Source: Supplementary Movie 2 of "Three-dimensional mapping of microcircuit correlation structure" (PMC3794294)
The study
The authors build a random-access two-photon microscope steered by acousto-optic deflectors. It hops between neurons in 3D in the visual cortex of anaesthetised mice, recording calcium signals while tracking tissue movement.

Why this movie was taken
It shows the small image planes interleaved with the neuron recordings, and the movement estimate computed from them. Cortex is normally loaded with the calcium dye Oregon Green BAPTA-1 (green channel) and the astrocyte dye sulforhodamine 101 (red channel). Two planes, one parallel and one perpendicular to the cortical surface, are placed over high-contrast objects such as blood vessels or astrocytes. The frames show four unlabelled greyscale panels: probably the two planes (left, right) in the two channels (top, bottom); which is which is not stated. The yellow dot is probably the estimated position. White corner marks are probably scale bars, without values. Planes were usually sampled at 10 Hz (25 Hz in some experiments); this movie's rate is not given. No clock.

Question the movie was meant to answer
Does the tissue move during recording, in which directions, and does the computed position match what is seen?

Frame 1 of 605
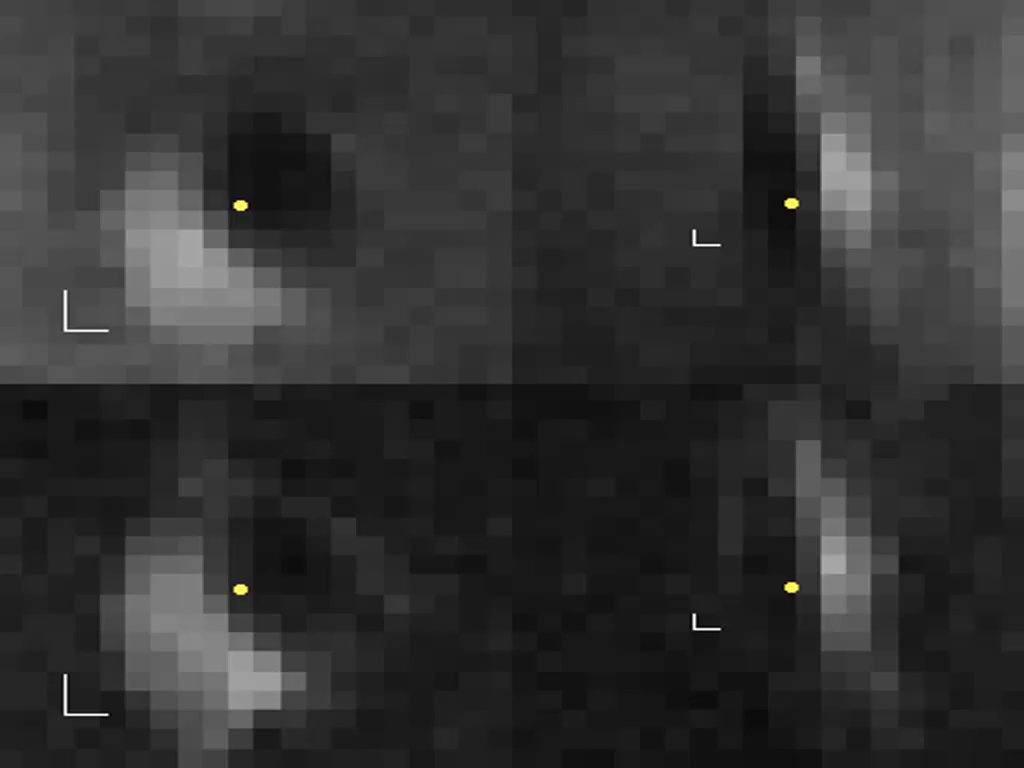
The system is living visual cortex in an anaesthetised mouse, and the landmark is probably an astrocyte pressed against a small blood vessel. The vessel lumen is dark because these dyes load cells and not plasma. The cell curves around one side of it as a bright crescent, as expected of a perivascular astrocyte, whose endfeet contact the vessel wall and help couple neural activity to blood flow.

The cell is bright in both rows. The upper row also has a diffuse glow from the surrounding tissue, so it is probably Oregon Green BAPTA-1, which fills neurons, neuropil and astrocytes. The lower row is dark apart from the cell, which fits astrocyte-selective sulforhodamine 101. The lumen is round in the left plane but a strip in the right, so the vessel probably dives from the surface and the right plane cuts it lengthwise.

Cortex in a living animal is soft and perfused. Heartbeat, breathing and changes in blood volume can push it, and a shift of a few micrometres can carry a neuron out of its recording point and mimic a calcium change. The experiment uses the vessel and astrocyte as a natural fiducial to measure that motion in three dimensions. This single frame gives only the starting position, with the estimate at the lumen's edge beside the cell; it cannot yet show movement.

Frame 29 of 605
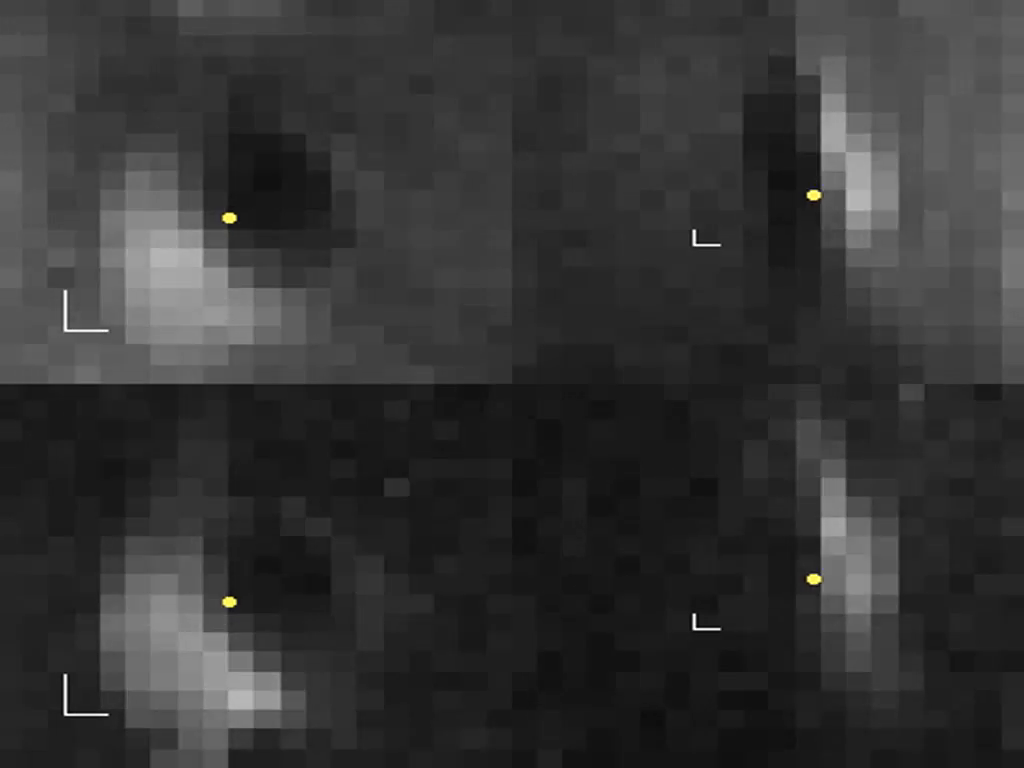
The cortex is moving as a piece, carrying the presumed astrocyte and vessel with it. In the left plane, both cell and lumen have shifted toward and below the astrocyte's side of the vessel, by roughly a tenth of the lumen's width. In the right plane, astrocyte and lumen have slid together away from the lumen's far side, by about a fifth of the narrower strip of lumen seen there. The cell keeps its crescent shape and its place against the vessel, and both channels agree, so bulk displacement explains this better than vessel dilation, astrocyte remodelling or a calcium signal.

The tissue did not drift steadily: it first shifted slightly the opposite way, reversed, partly returned, then went furthest at the end. The estimate follows each reversal in both planes, although in the right plane it travels about twice as far as the tissue. It also climbs along the vessel while the astrocyte shows no matching rise, so that axis is not yet verified. Breathing, pulse and slow blood-volume change are all possible drivers, but without a clock the rhythm cannot be assigned.

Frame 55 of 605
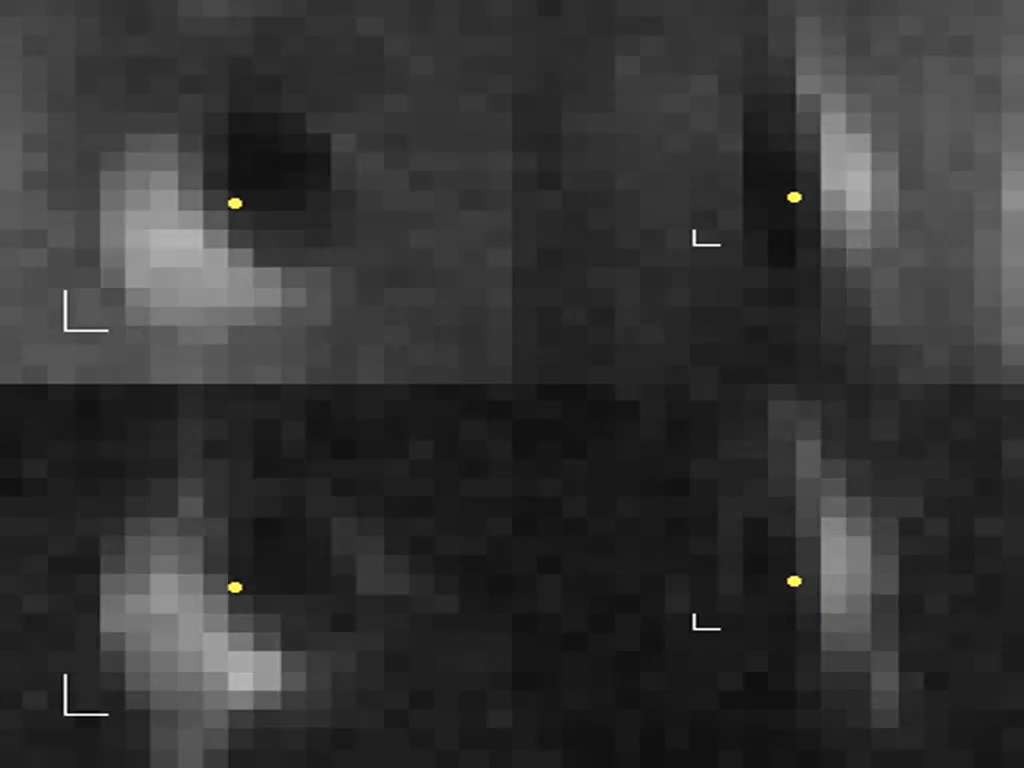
The cortex first goes further out, partly recoils and returns, holds for about ten frames, and then abruptly recoils. In the left plane, the presumed astrocyte and vessel lumen rise together in the final step by about a seventh of the lumen's height, with only a small sideways component away from the astrocyte's side. In the right plane, the astrocyte slides toward the lumen. Both directions oppose the earlier net shift, so the tissue is probably recoiling toward its starting position. A faint rim on the vessel's far side, possibly astrocyte endfeet, travels with the cell, and both walls moving together argues against dilation. A hold followed by a fast step could be a breath after a pause or a postural twitch. The estimate follows the excursion, hold and step.

Midway, around frames 37–47, the tissue around vessel and cell brightens by up to about 13% in both planes at once in the probable Oregon Green channel, and only weakly in the other. Motion explains little of it, and the astrocyte hardly changes, which argues against a change in laser power. It is probably a burst of calcium activity in the neuropil; in visual cortex, Oregon Green neuropil signals are known to be coherent over at least 200 micrometres (PMC5519560).

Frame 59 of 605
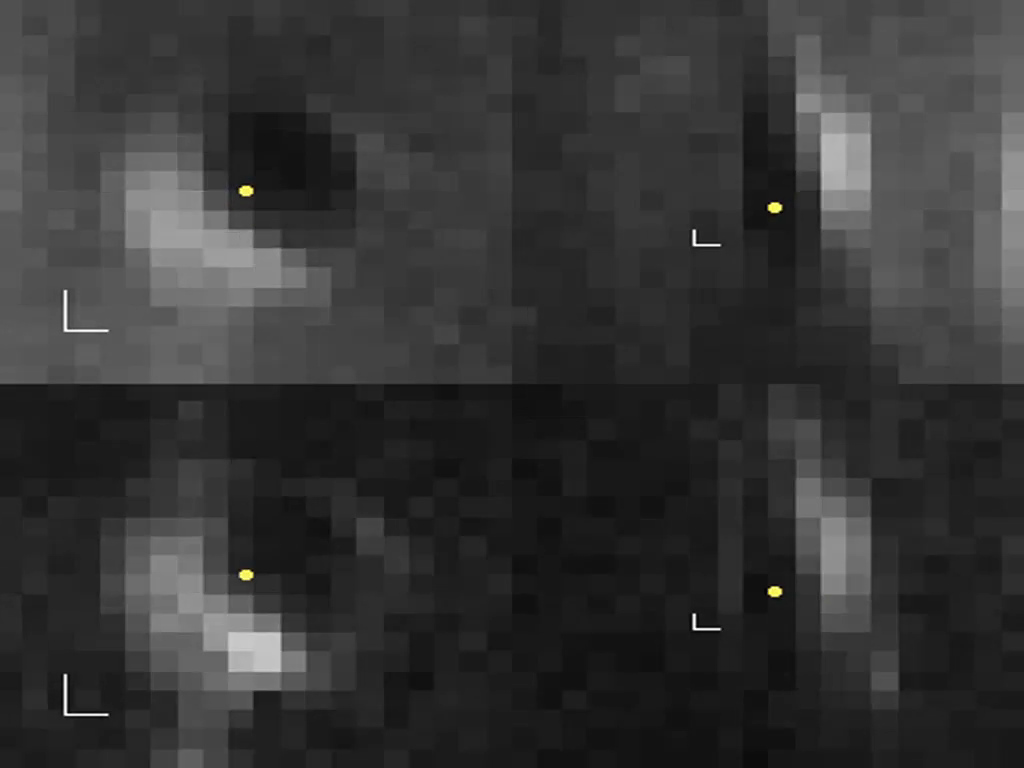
The cortex continues its recoil with a sudden depth movement. Within two frames the presumed astrocyte in the right plane jumps upward along the vessel, by roughly a fifteenth of its visible length, in both channels. In the same sample the left plane shows astrocyte and lumen kicked briefly toward the astrocyte's side, by about a tenth of the lumen's width. Two frames later they have swung back across and up, completing most of the recoil.

The astrocyte's profile in the left plane becomes thinner, the spot at one end of its crescent brightens and the far rim becomes clearer. The probably sulforhodamine channel shows the same change, so a calcium signal is unlikely: the tissue has moved through the plane and exposed a different slice of an irregular cell, as the vertical jump in the right plane requires if that plane's long axis is depth.

The estimate reproduces the sideways kick and recoil. Along the vessel it jumps at the same moment but in the opposite direction to the tissue, so that axis may be plotted reversed. A kick, depth jump and recoil this fast look more like a muscle twitch or a large breath than a slow blood-volume change, but this is a guess.

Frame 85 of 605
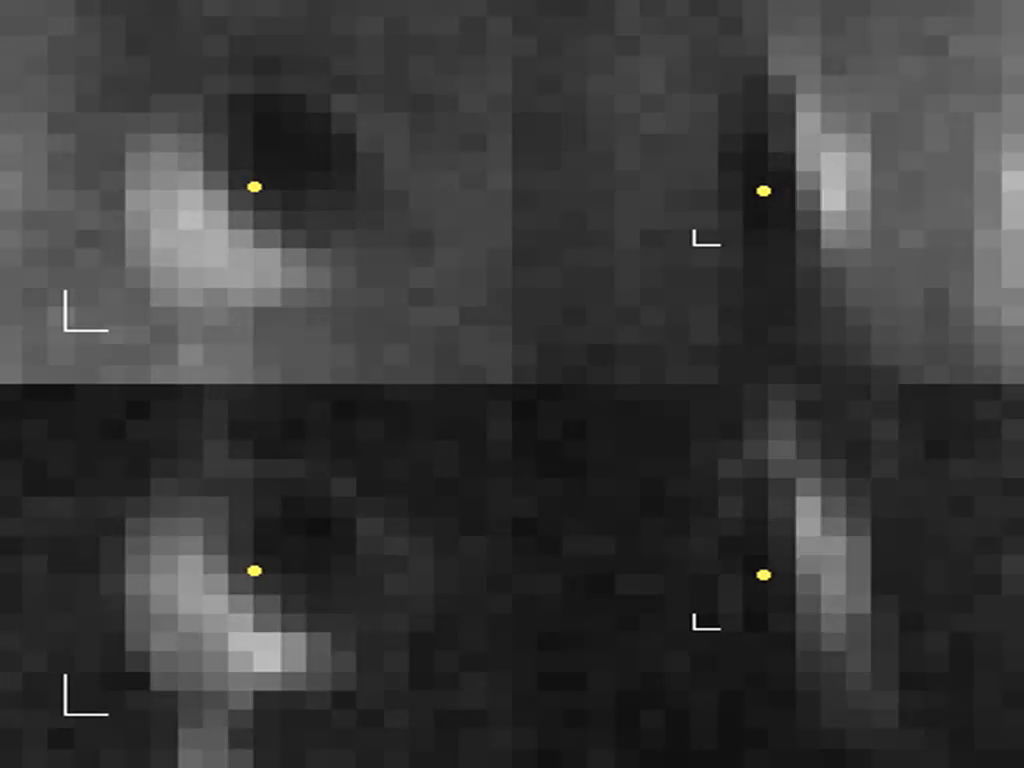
The cortex recoils further across the vessel while slowly undoing its depth jump. Sideways, there is a brief counter-shift, a step, a hold and then a slow creep: lumen, presumed astrocyte and a second bright structure beyond it shift together, which strengthens the case for bulk displacement over dilation. Along the vessel in the right plane, the astrocyte sinks back steadily and has lost about three quarters of its rise by the end.

The left plane agrees: the crescent thickens again, and the far rim weakens as the original slice returns. The estimate follows the sideways motion and relaxes along the vessel at the same rate, again in the opposite direction to the cell. An abrupt depth jump followed by gradual relaxation suggests soft tissue creeping back after a quick push or pull, though what pushed it is not visible.

The surrounding tissue also brightens briefly in both planes around frames 75 and 85, by about 7 and 10%, mostly in the probable Oregon Green channel. The astrocyte's brighter look at the end coincides with the second of these and need not be a calcium signal of its own; the surrounding rise is probably neuropil activity.

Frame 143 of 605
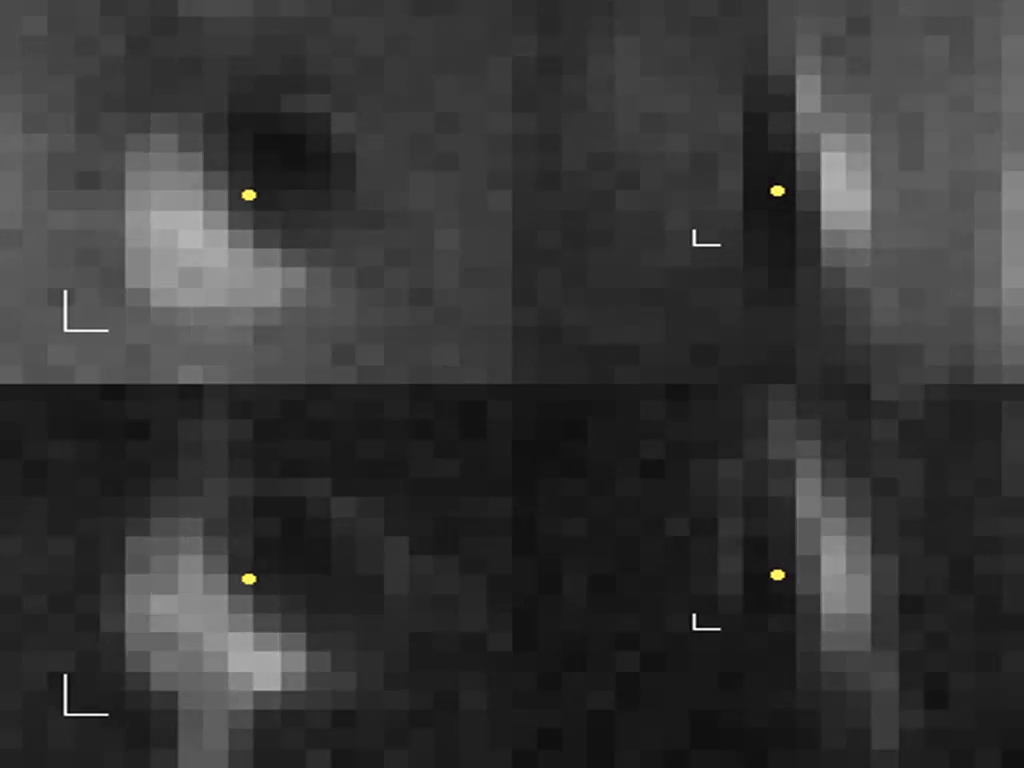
The cortex now makes small swings around its recoiled position and ends by moving out again, quickly, in the last four frames. In that last step the left plane shows the lumen's upper margin and the presumed astrocyte dropping by about a seventh of the lumen's height, with a smaller shift toward the astrocyte's side. In the right plane, astrocyte, lumen and second bright structure shift sideways together by a clear fraction of the lumen's width. Both walls and the neighbouring tissue travel together in both channels, so bulk displacement still fits best. The depth displacement finishes relaxing, with the astrocyte settling a little lower along the vessel, and the estimate again drifts the opposite way on that axis.

Downward and sideways motion on the left both accompany the sideways motion on the right, so the right plane probably cuts diagonally across the left one. The cause of the swings remains open.

Near frame 113 the tissue around the vessel brightens for a few frames by about 11% in both planes, in the probable Oregon Green channel, while the astrocyte barely changes. This is probably another neuropil calcium event. A rounded patch across the vessel brightens a few frames earlier, near 109, and could be a neuron.

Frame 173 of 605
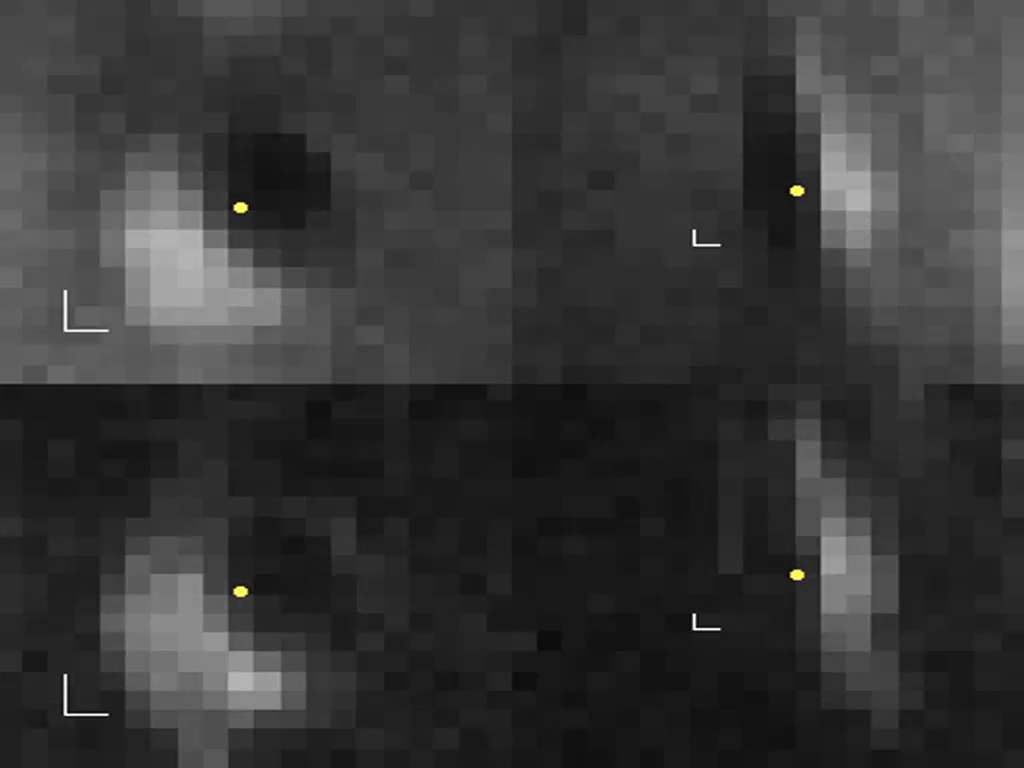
The cortex first holds near its outward position with small jitter, then creeps further the same way and ends with a quicker step. In the left plane, the presumed astrocyte and vessel lumen finish lower by about a fifth of the lumen's height and slightly toward the astrocyte's side. In the right plane, cell and lumen edge shift together by a smaller amount. Both channels show this and the lumen has no clear net widening, so bulk displacement fits better than dilation. Position along the vessel barely changes, in tissue or estimate, so this outward motion lies mainly across the vessel. A slow offset beneath faster swings fits best; its driver could be blood volume, posture or settling after the earlier recoil.

At frame 151 the surrounding tissue brightens abruptly by about 14% in both planes and fades within a few frames. The change is far stronger in the probable Oregon Green channel, and the astrocyte changes much less, so a synchronous burst of neuropil calcium activity is more likely than a change in illumination. It does not coincide with any large displacement.

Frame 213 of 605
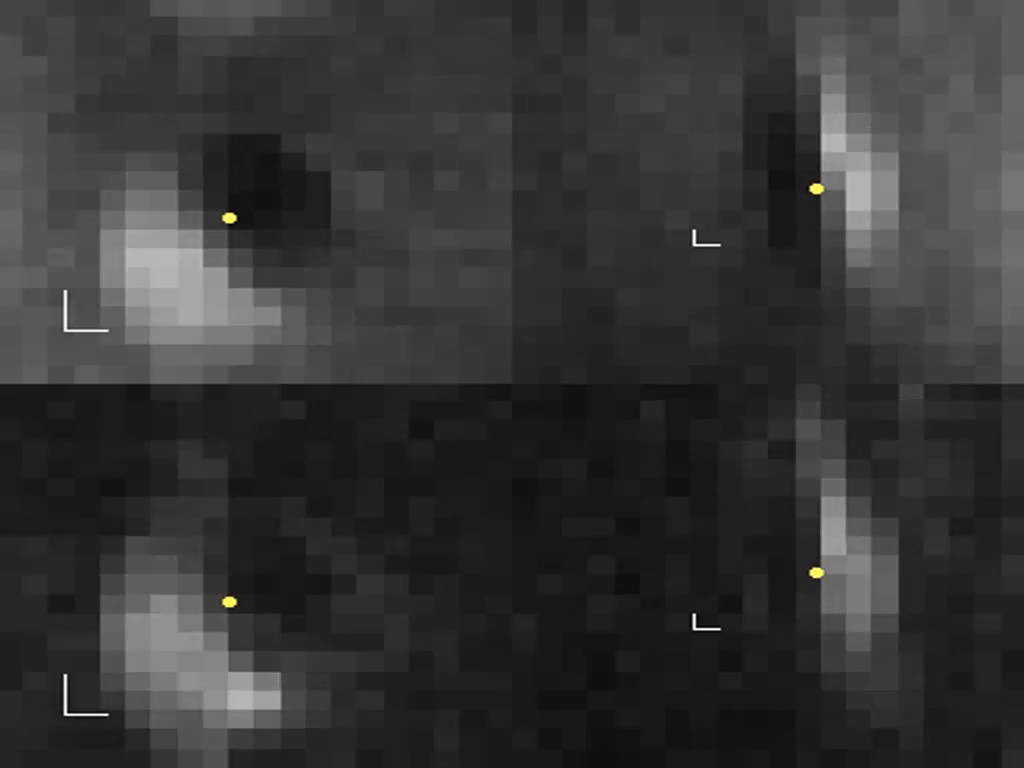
The cortex holds its displaced position for most of this interval, with small jitter and one brief return, then steps further the same way at the end. In the left plane, the presumed astrocyte and the lumen's near edge shift down by about an eighth of the lumen's height and less toward the astrocyte's side. In the right plane, the lumen and the astrocyte's inner edge move sideways together by about a seventh of the lumen's strip, while the second bright structure is largely carried out of view.

The vessel's far wall hardly moves on the left, which alone might suggest dilation. On the right, however, it follows the near wall, so bulk displacement still fits better.

The estimate matches the hold and step in direction and timing, with almost no motion along the vessel, but in the right plane it travels more than twice as far as the tissue. The faint process above the astrocyte reappears during the hold, so its earlier fading was probably flicker and not evidence of depth motion. The outward movement has built up gradually since the last recoil; whether it again ends abruptly will help separate slow drift from irregular swings.

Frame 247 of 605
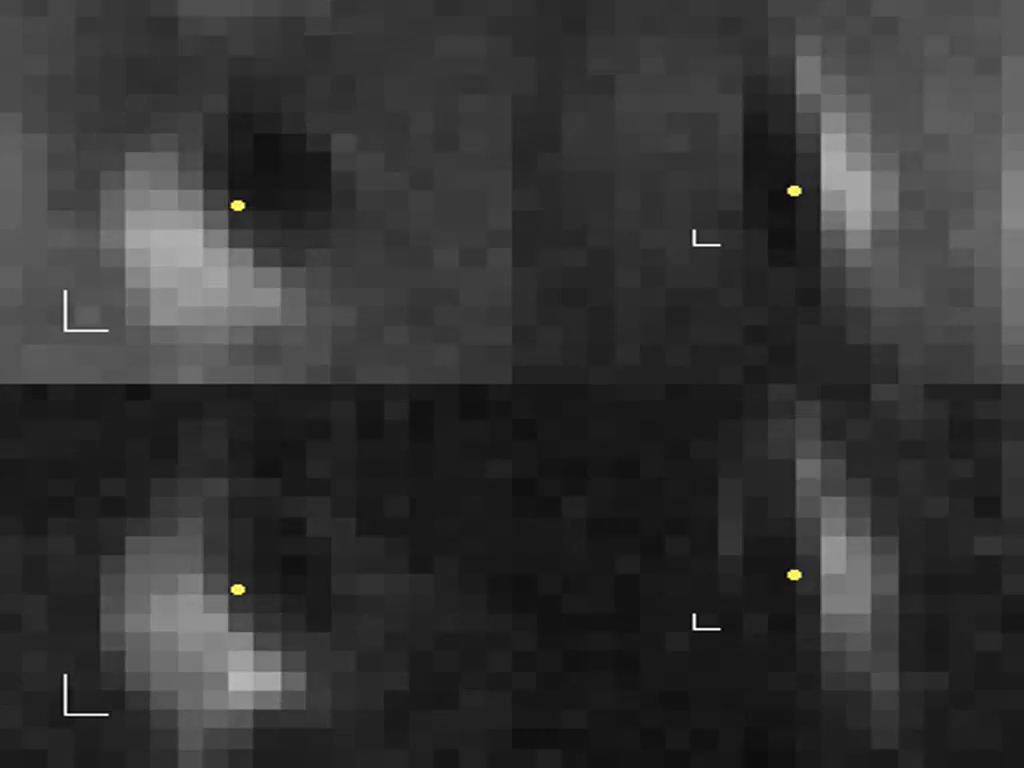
The cortex suddenly recoils after a long outward build-up, answering the question left by the last step. It first creeps back slightly, slips out again and holds; then, in the last two frames, comes the large recoil step. In the left plane, the presumed astrocyte's bright end spot and the lumen's upper margin rise by about a sixth of the lumen's height. In the right plane, the astrocyte and the darkest core of the lumen slide back together as the second bright structure returns to view, so bulk displacement still fits better than dilation. Little moves along the vessel yet. The estimate reproduces the small return, the reversal and the recoil.

This recoil begins about 190 frames after the start of the first one. At 10 or 25 planes per second that would be roughly 19 or 8 seconds, much slower than breathing in anaesthetised mice, which is around once a second or faster (up to 3 Hz in PMC10911610). Single ordinary breaths are therefore an unlikely cause of the whole cycle, unless the movie skips samples.

At frame 239 the rounded patch across the vessel brightens by about a quarter and fades almost at once, mainly in the probable Oregon Green channel and during little movement. It is probably a neuron with a brief calcium rise.

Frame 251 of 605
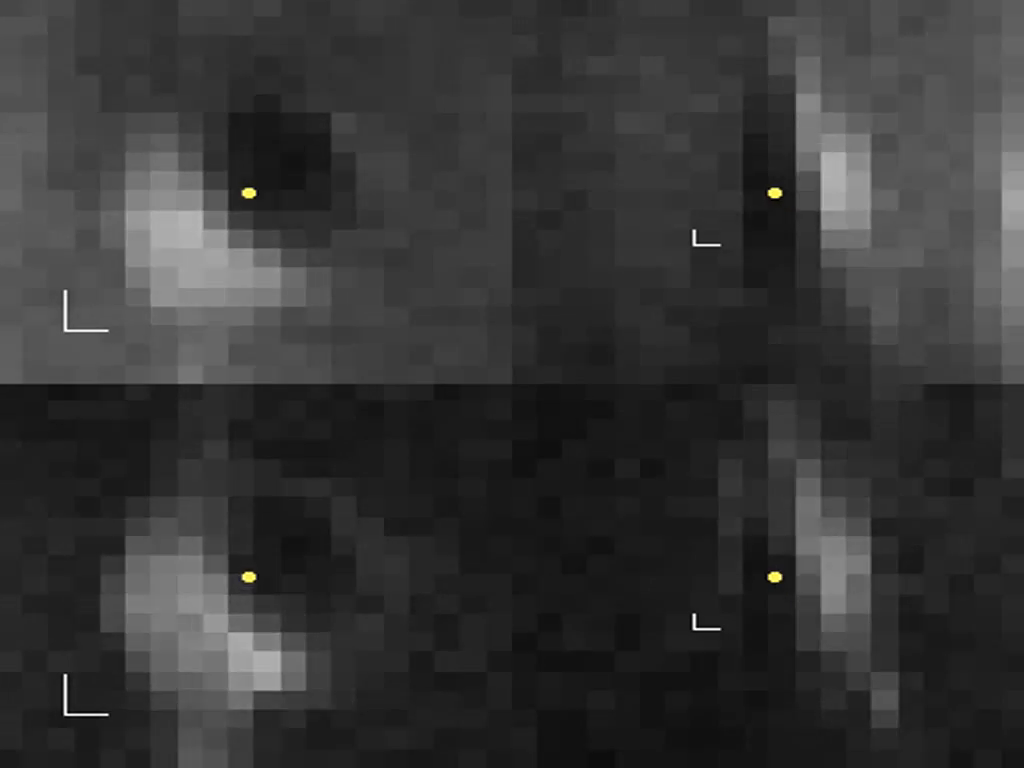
The cortex carries on with its recoil in two further steps, each smaller than the one that began it. In the left plane, the presumed astrocyte's lower margin and bright end spot rise by about a seventh of the lumen's height and shift slightly toward the vessel, and a process trailing below the cell body becomes more visible in both channels. In the right plane, the astrocyte's outer edge retreats toward the lumen as the second bright structure comes further into view.

The lumen's far wall hardly moves on the right, so the vessel looks narrower there, as in constriction. On the left, however, the far margin shifts outward and the lumen does not narrow, so bulk displacement still fits better.

The estimate follows in both planes. Neither it nor the tissue moves much along the vessel, so this recoil has so far been mainly across it. Slow outward creep ended by a rapid return resembles loading and release more than the smooth rise and fall of an ordinary breath; a large breath, a muscle twitch or a slipping contact could release it, and the movie cannot choose between them.

